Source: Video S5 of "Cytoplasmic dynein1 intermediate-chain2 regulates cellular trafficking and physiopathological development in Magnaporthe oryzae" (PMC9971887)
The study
The authors study cytoplasmic dynein 1 intermediate chain 2 (MoDync1I2) in Magnaporthe oryzae. They tag it with GFP, delete it and overexpress it, and examine growth, spore production, infection and transport inside the cell.

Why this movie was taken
It belongs to a set following the GFP-tagged protein in hyphae, in asexual spores (conidia) and during appressorium formation; this one is the appressorium stage. The fusion was put into the wild-type strain Guy11. Green is MoDync1I2-GFP; grey is the transmitted-light (DIC) image, and the two are merged in a single panel. No separate microtubule or nuclear marker is described for this movie. Nothing in the frames labels individual structures. The printed clock runs from about 0 to 5 min 59 s over 23 frames, so about 16 s apart if evenly spaced. Scale bar 10 µm. The video number is inferred from file order and the merged view.

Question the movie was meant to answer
Where is MoDync1I2-GFP in the fungal cell at this stage, and does its distribution change over time?

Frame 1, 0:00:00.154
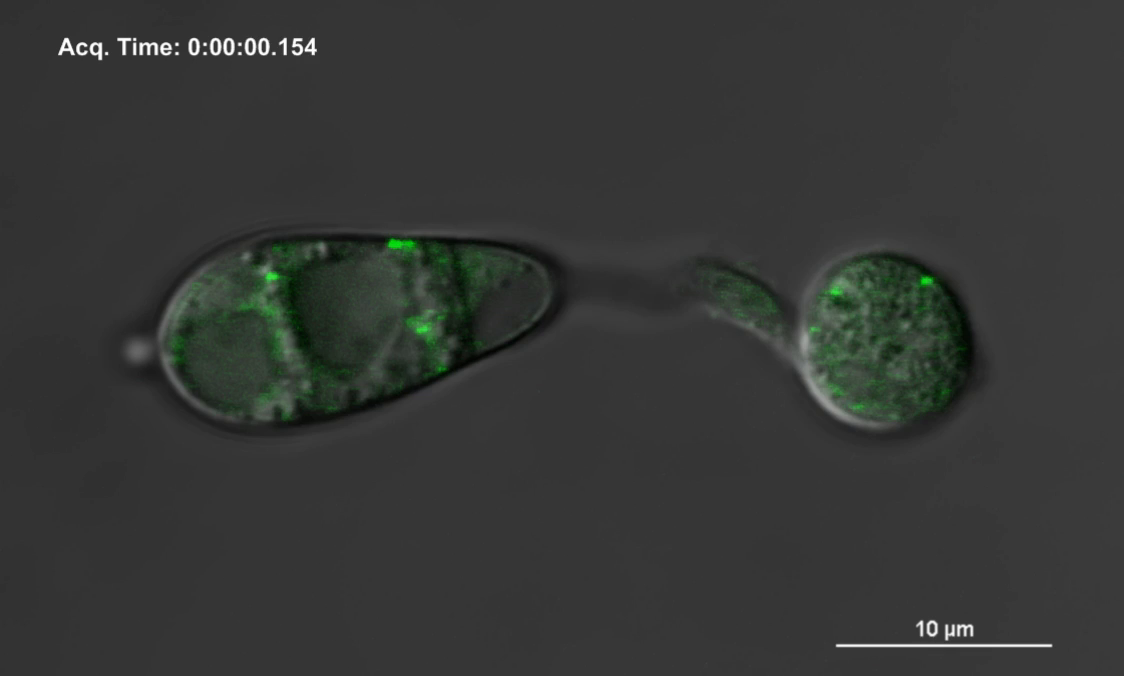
A rice blast spore is shifting its resources into an infection cell. The three-celled conidium has put out a germ tube from its tapered end, and the tube tip has swollen into a round appressorium about 8 µm across. In this fungus, the appressorium normally receives lipid and glycogen from the spore, melanises its wall and builds turgor to breach the leaf, while the conidium undergoes autophagy and dies. Large smooth compartments, probably vacuoles, already fill much of the spore cells, whereas the appressorium is densely granular, consistent with stored reserves.

Cytoplasmic dynein carries cargo toward microtubule minus ends, and its intermediate chain links the motor to dynactin and cargo. In other filamentous fungi, dynein also gathers at microtubule plus ends and septa. The movie asks where MoDync1I2 resides here and whether it moves.

At the start, MoDync1I2-GFP is present in both the conidium and the appressorium as a weak cytoplasmic haze that is fainter in the vacuole-like spaces. Brighter foci sit at the spore cortex, in the cytoplasm near the septa and around the appressorium edge. These could be motor clusters on microtubule ends, septum-associated pools or cargo-bound dynein; without a second marker, one frame cannot separate them. The germ tube is partly out of focus, so its faint signal says little.

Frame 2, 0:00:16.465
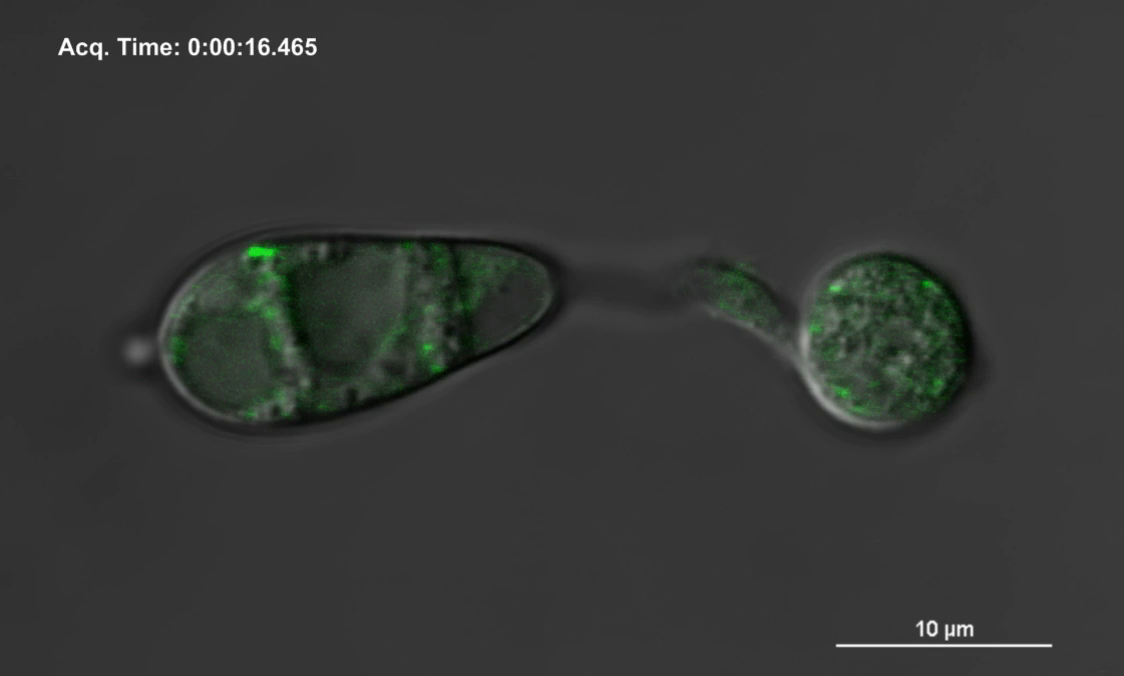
The bright MoDync1I2 pools in the spore turn over within 16 s, while the cell architecture and the weak cytoplasmic haze barely change. The cortical focus in the middle cell is gone, and the cluster beside the septum nearest the germ tube has broken down to a few small spots closer to the side wall. A strong new focus sits where the other septum meets the cortex, about 1 µm from a spot seen earlier, so that spot may have moved there. Transfer from the lost cortical focus is less likely, since it would have to pass the septum.

This argues against the brightest foci being fixed septal anchors. Motor-bound cargo or dynein on growing and shrinking microtubule ends would fit, but so would drift out of the focal plane, and this interval is too long to track individual spots. In the appressorium, peripheral foci also change in brightness, with no visible net shift of MoDync1I2 toward it.

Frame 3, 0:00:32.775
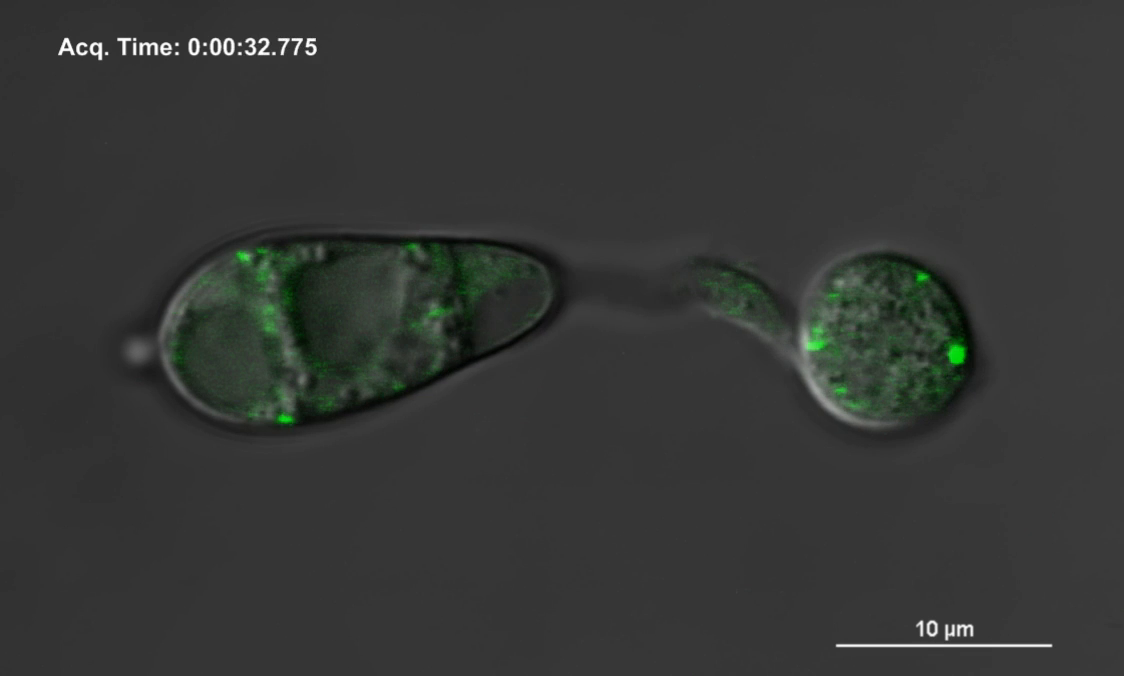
The appressorium now holds MoDync1I2 in strong cortical foci. One about 0.9 µm across lies opposite the germ tube where only haze was visible, and another sits near the neck where a weak spot preceded it. The outline and focus of the cell are unchanged, but its granules have rearranged, so the cytoplasm is being stirred and may carry some foci along or into the plane. The large focus is too big for a single motor complex; it is probably many dyneins on one organelle or clustered at microtubule ends, though saturation may enlarge it.

Other peripheral spots are longer-lived: one on the side away from the neck has stayed within about 0.3 µm since the start, over 30 s, while its brightness fell and recovered. Some cortical sites therefore keep dynein, or keep regaining it, despite the stirring around them.

In the spore, the strong focus at the basal septum has shrunk to a small spot, while a new one appears where that septum meets the opposite wall. Septal edges may therefore capture dynein repeatedly but briefly. Simultaneous gain and loss do not establish transfer from spore to appressorium.

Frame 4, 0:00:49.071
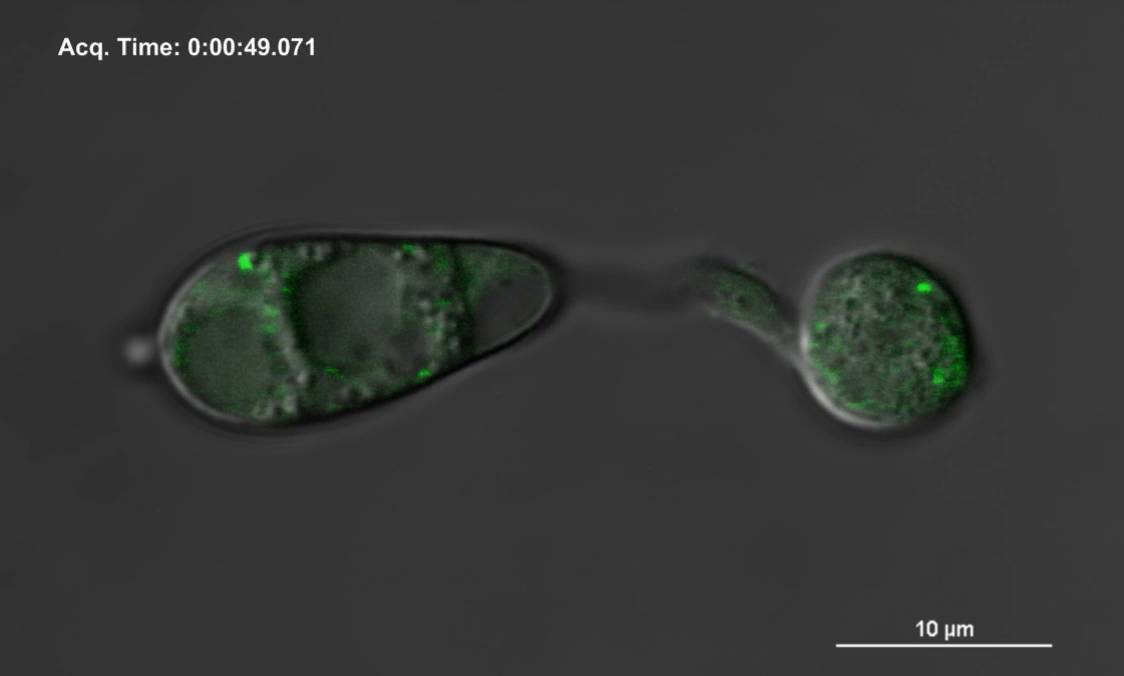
The appressorium does not keep its strong MoDync1I2 pool compact. The large focus opposite the germ tube has given way to a granular patch of about 2 µm at the same cortex, with a small focus roughly 1.4 µm from the old position. The pool may have split into smaller dynein-bearing units that are still nearby, or its carrier organelle may have moved out of the focal plane, leaving a blurred signal. The cell outline is equally sharp, so whole-cell focus drift is less likely. The focus by the neck has faded too, so these strong foci are passing states rather than steady accumulation. By contrast, the peripheral focus farther round from the neck, present since the start, brightens and shifts inward by about 0.5 µm; at nearly 50 s it outlasts the others, so pools differ in lifetime.

In the spore, the small spot beside the basal septum is strong again, while its counterpart at the opposite wall has vanished. Regrowth at one site supports repeated recruitment there, though a single structure bobbing through the focal plane would look the same. In the middle cell, a second space that excludes MoDync1I2, probably a vacuole, has opened beside the septum nearest the germ tube over the last two intervals, so organelles there are also being rearranged or are moving into the plane.

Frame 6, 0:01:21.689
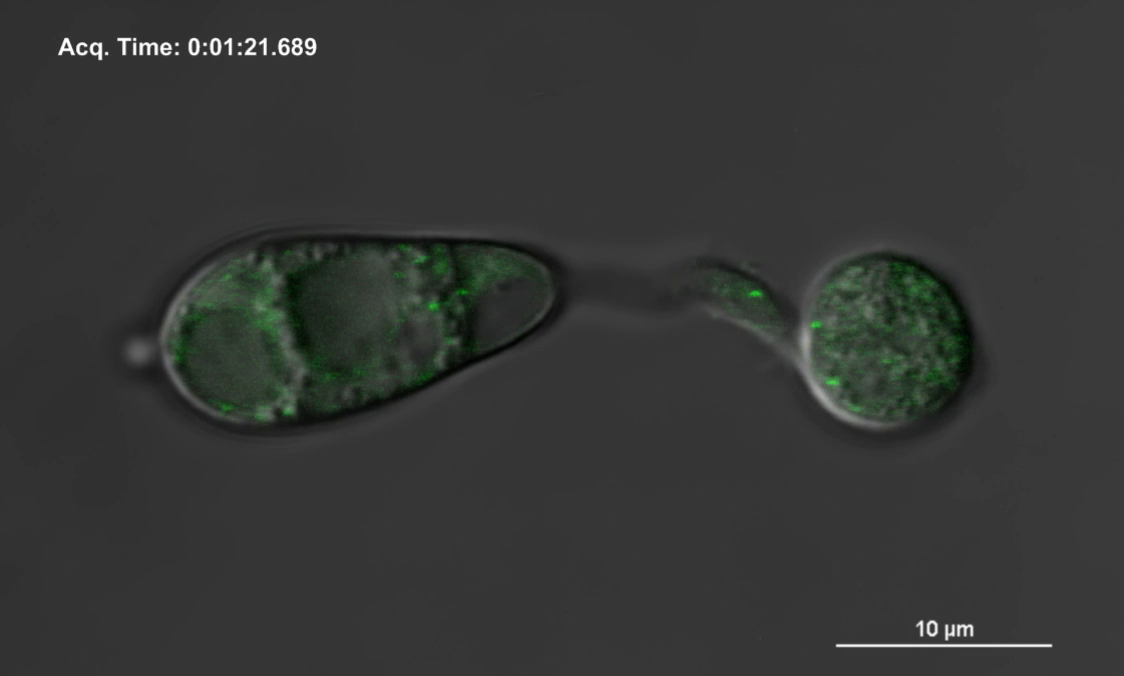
MoDync1I2 keeps relocating between clusters while its cytoplasmic haze changes little. In the basal spore cell, the strong focus beside the septum vanished within 16 s as one of similar size and brightness appeared at the opposite cortex, about 7 µm away. A single carrier would need only about 0.4 µm/s, plausible for motor-driven transport, but independent loss and assembly fits equally well. By now only a faint spot remains there. That site lies roughly 3 µm from the septum, so my suggestion of repeated capture at septal edges is weakened.

In the middle cell, a short bent streak lit up beside the vacuole-like space, where a faint line had been one frame earlier, and then faded. Dynein may have moved or gathered along a track already there. Small foci now flank the septum nearest the germ tube.

The germ tube shows its first distinct focus, near the appressorium, so dynein clusters can occupy this connection; its direction is unknown. In the appressorium, the peripheral focus that had lasted nearly 50 s spread into a diffuse cortical patch of about 2 µm and then faded into the haze, as the pool opposite the neck had done. Strong pools may thus end by dispersing along the cortex, or by leaving the focal plane. A transient focus opposite the neck has gone and two now sit on the neck side, again without net accumulation.

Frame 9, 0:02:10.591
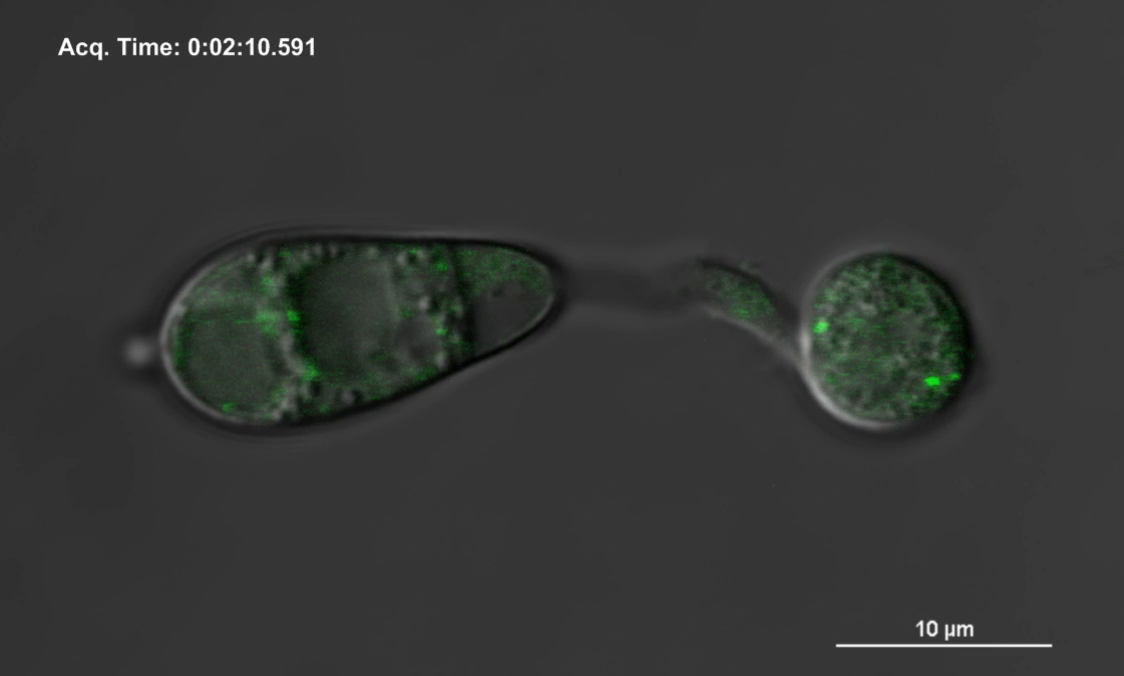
MoDync1I2 again shows both lasting and short-lived pools. In the appressorium, a strong focus formed within 16 s near the cortex away from the neck, about where one had appeared before, and has stayed there for over 30 s, stretching and now lying beside a smaller spot. This fits dynein held on an organelle or at clustered microtubule ends. A neck-side focus faded and came back within about 1 µm, suggesting repeated recruitment or movement through the focal plane.

In the middle spore cell, a focus returned for one frame where the bent streak had been. Two foci beside the septum nearest the germ tube brightened and moved roughly 0.7 µm toward it, then faded to small remnants as two appeared along the basal septum. Transport across the cell at about 0.4 µm/s could link the pairs, but no path is visible, and one of the new foci lies only about 1 µm from the spot where the streak had been, a much nearer possible source. The faint basal cortical spot has barely moved.

The germ-tube focus disappeared within one interval, its destination unknown. Since the start, the haze has dimmed somewhat in both spore and appressorium. Bleaching is a likely cause, and the appressorium does not gain signal, which favours local redistribution over bulk transfer into it.

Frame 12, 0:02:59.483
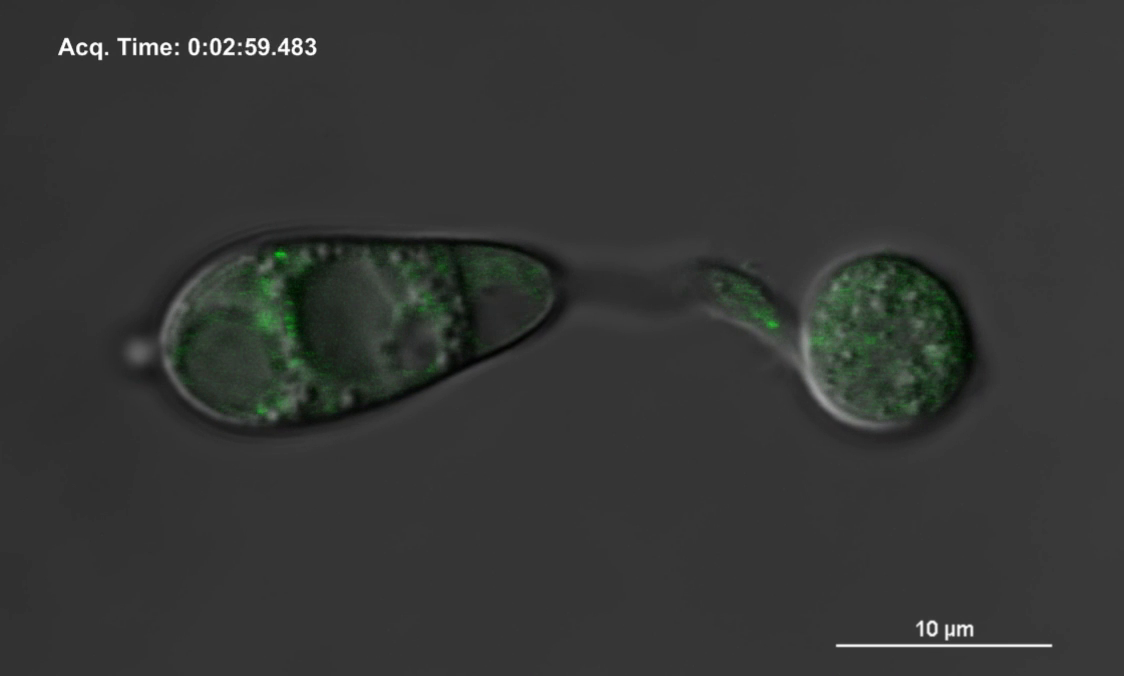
MoDync1I2 disperses from its strongest clusters and then reappears in smaller ones, so even the longer-lived pools last only tens of seconds. In the appressorium, the focus that had lasted over 30 s disappeared within 16 s. The neck-side focus shifted about 0.6 µm toward the neck, then spread into a weak patch that remains there. The appressorium's granules keep rearranging while the basal spore cell in the same plane hardly changes, so its cytoplasm is actively stirred; this may carry some pools out of view.

A focus about 1 µm across formed near the middle spore cell's cortex and was lost within the next interval. It lay about 1.5 µm from an earlier septal spot, so a moving organelle loaded with dynein is possible, but the path is unseen. A new focus has now appeared where the basal septum meets the side wall.

Two weak germ-tube foci faded before a brighter one appeared near the appressorium, less than 1 µm from where one of them had been. Local recruitment or passing cargo could explain this; direction remains unresolved.

By contrast, a diffuse pool has persisted since the start in the basal cell's cytoplasm beside the septum, and fine spots now line the septum's middle-cell side. Septal regions may thus hold dynein broadly while individual clusters turn over.

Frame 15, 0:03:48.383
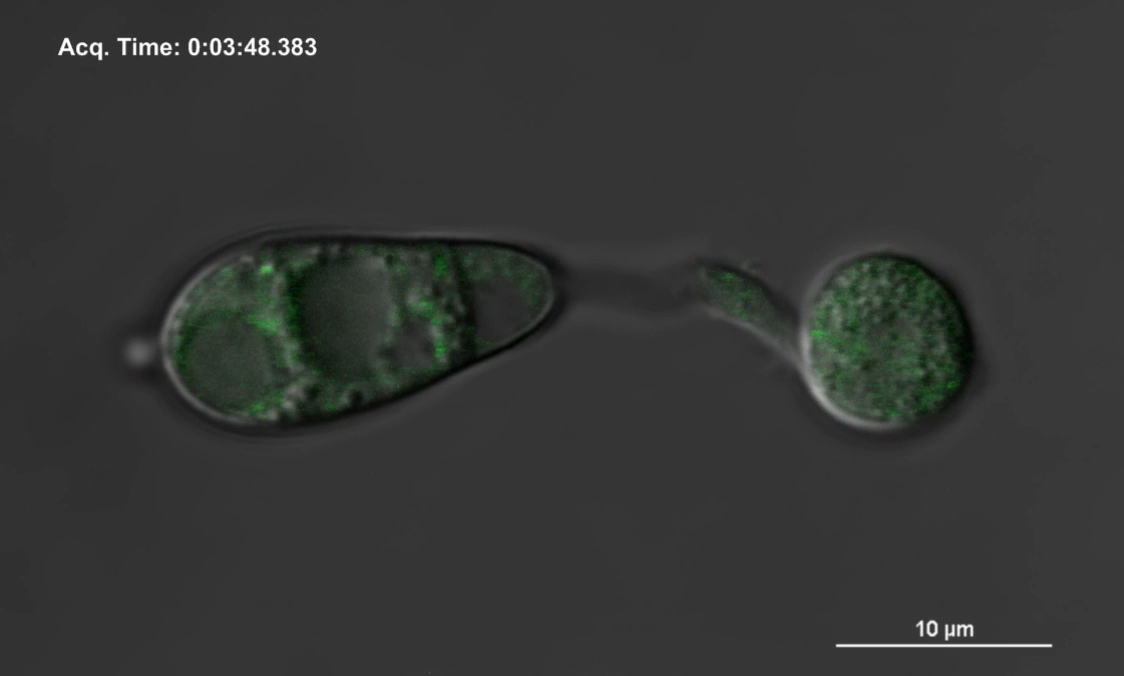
MoDync1I2 builds a cluster at the appressorium cortex beside the neck and then loses it, all within about 50 s. A weak patch was already there when the bright germ-tube focus sat roughly 2 µm away. Over the next 16 s that focus vanished and the patch brightened, then it condensed into a compact spot, and now only a faint, broader patch remains. Dynein-bearing cargo entering from the tube could have contributed, needing only about 0.15 µm/s, but the earlier patch makes local gathering at least as likely. Foci have appeared on this side before, so the region probably recruits dynein repeatedly.

The appressorium's granules go on rearranging from frame to frame under an unchanged outline, so the cluster forms and disperses within moving cytoplasm, and stirring may alter which pools are visible.

In the spore, the focus where the basal septum meets the wall lasted one more interval and then faded. Spots along that septum strengthened and then weakened, while a row of spots now forms on the middle-cell side of the septum nearest the germ tube, where foci had come and gone. Septum-associated pools thus shift in strength, while the haze shows no clear net transfer to the appressorium.

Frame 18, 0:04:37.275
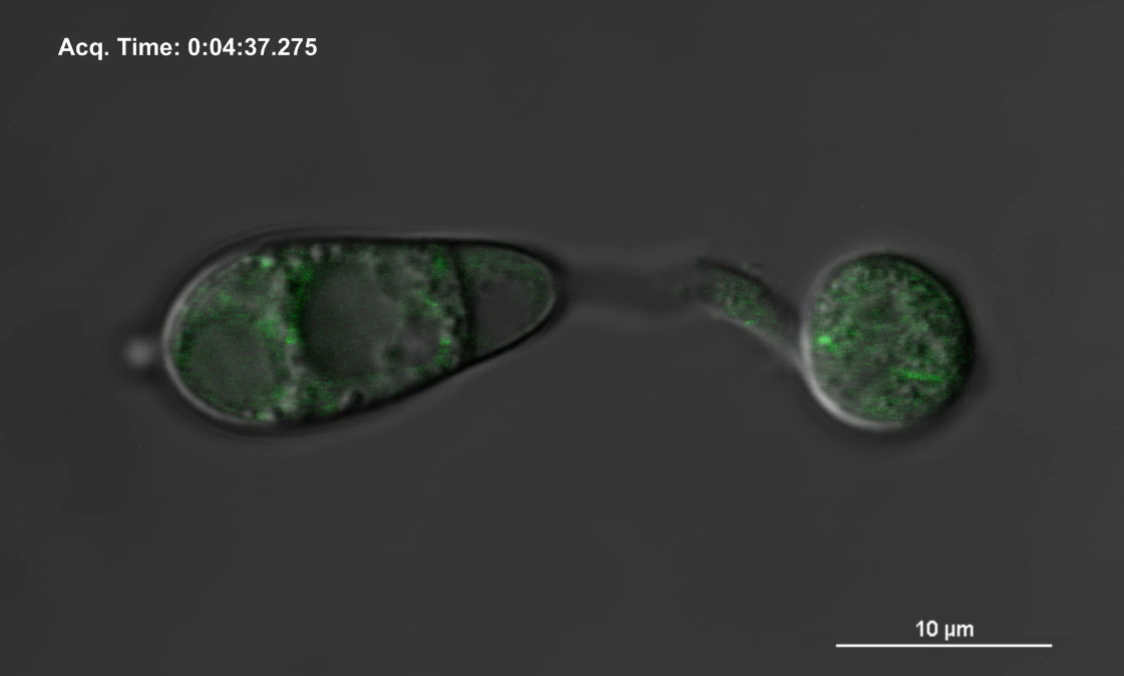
MoDync1I2 in the appressorium gathers into a compact focus away from the neck, which then gives way to a streak that lengthens to almost 2 µm at nearly the same place over about 30 s. Dynein spread along a microtubule or on an elongating tubular organelle would fit. Cargo moving during the scan is less likely, because the streak persists for two frames. Without a microtubule marker, these remain guesses.

Beside the neck, weak spots strengthen and become one bright focus, the second such build-up there, which supports repeated recruitment. A germ-tube focus again vanishes as this pool condenses, but the weak spots came first, so delivery from the tube remains unproven.

In the middle spore cell, MoDync1I2 lines the basal septum, then concentrates at its cortical corner and in an arc around the vacuole-like space, before weakening. The row near the other septum disappears and partly returns. The thin cytoplasm around the vacuole may thus be a transport route between septal regions, though no transfer is seen.

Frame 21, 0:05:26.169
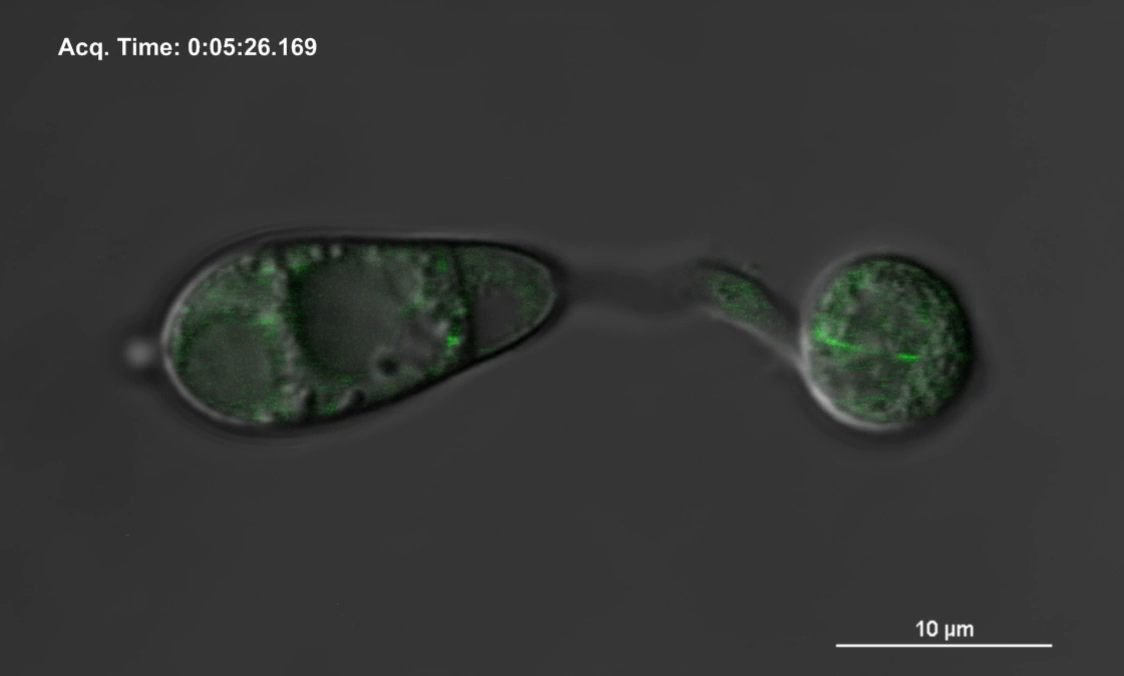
MoDync1I2 in the appressorium now lies in lines, as if dynein were on tracks or on tubular organelles. The neck-side focus brightens, stays in place for over 30 s while lengthening, and becomes a streak reaching almost 2 µm into the cell. The streak away from the neck dims and shortens, then brightens again, and shifts sideways to about 1 µm nearer the cell centre. Because it is visible in every frame and moves in small steps, it is probably one structure being displaced, by cytoplasmic stirring or a swinging microtubule, rather than a new one each time. That it survives while the granules around it reshuffle fits an extended track or tubule better than loose clusters. The two streaks now follow one gently curved line with a dim gap of about 1.5 µm, so they may share a microtubule bundle, but that is a guess without a microtubule marker. The neck pool strengthens while the germ tube shows only weak granular signal, which favours local gathering over delivery, though cargo passing between frames could be missed.

In the middle spore cell, a focus beside the septum nearest the germ tube appears, fades and returns within about 0.5 µm, supporting repeated recruitment there or movement through the focal plane. A basal-cell cortical focus lasts only one frame, whereas the diffuse pool between vacuole and septum persists, so this cytoplasm holds dynein more stably.

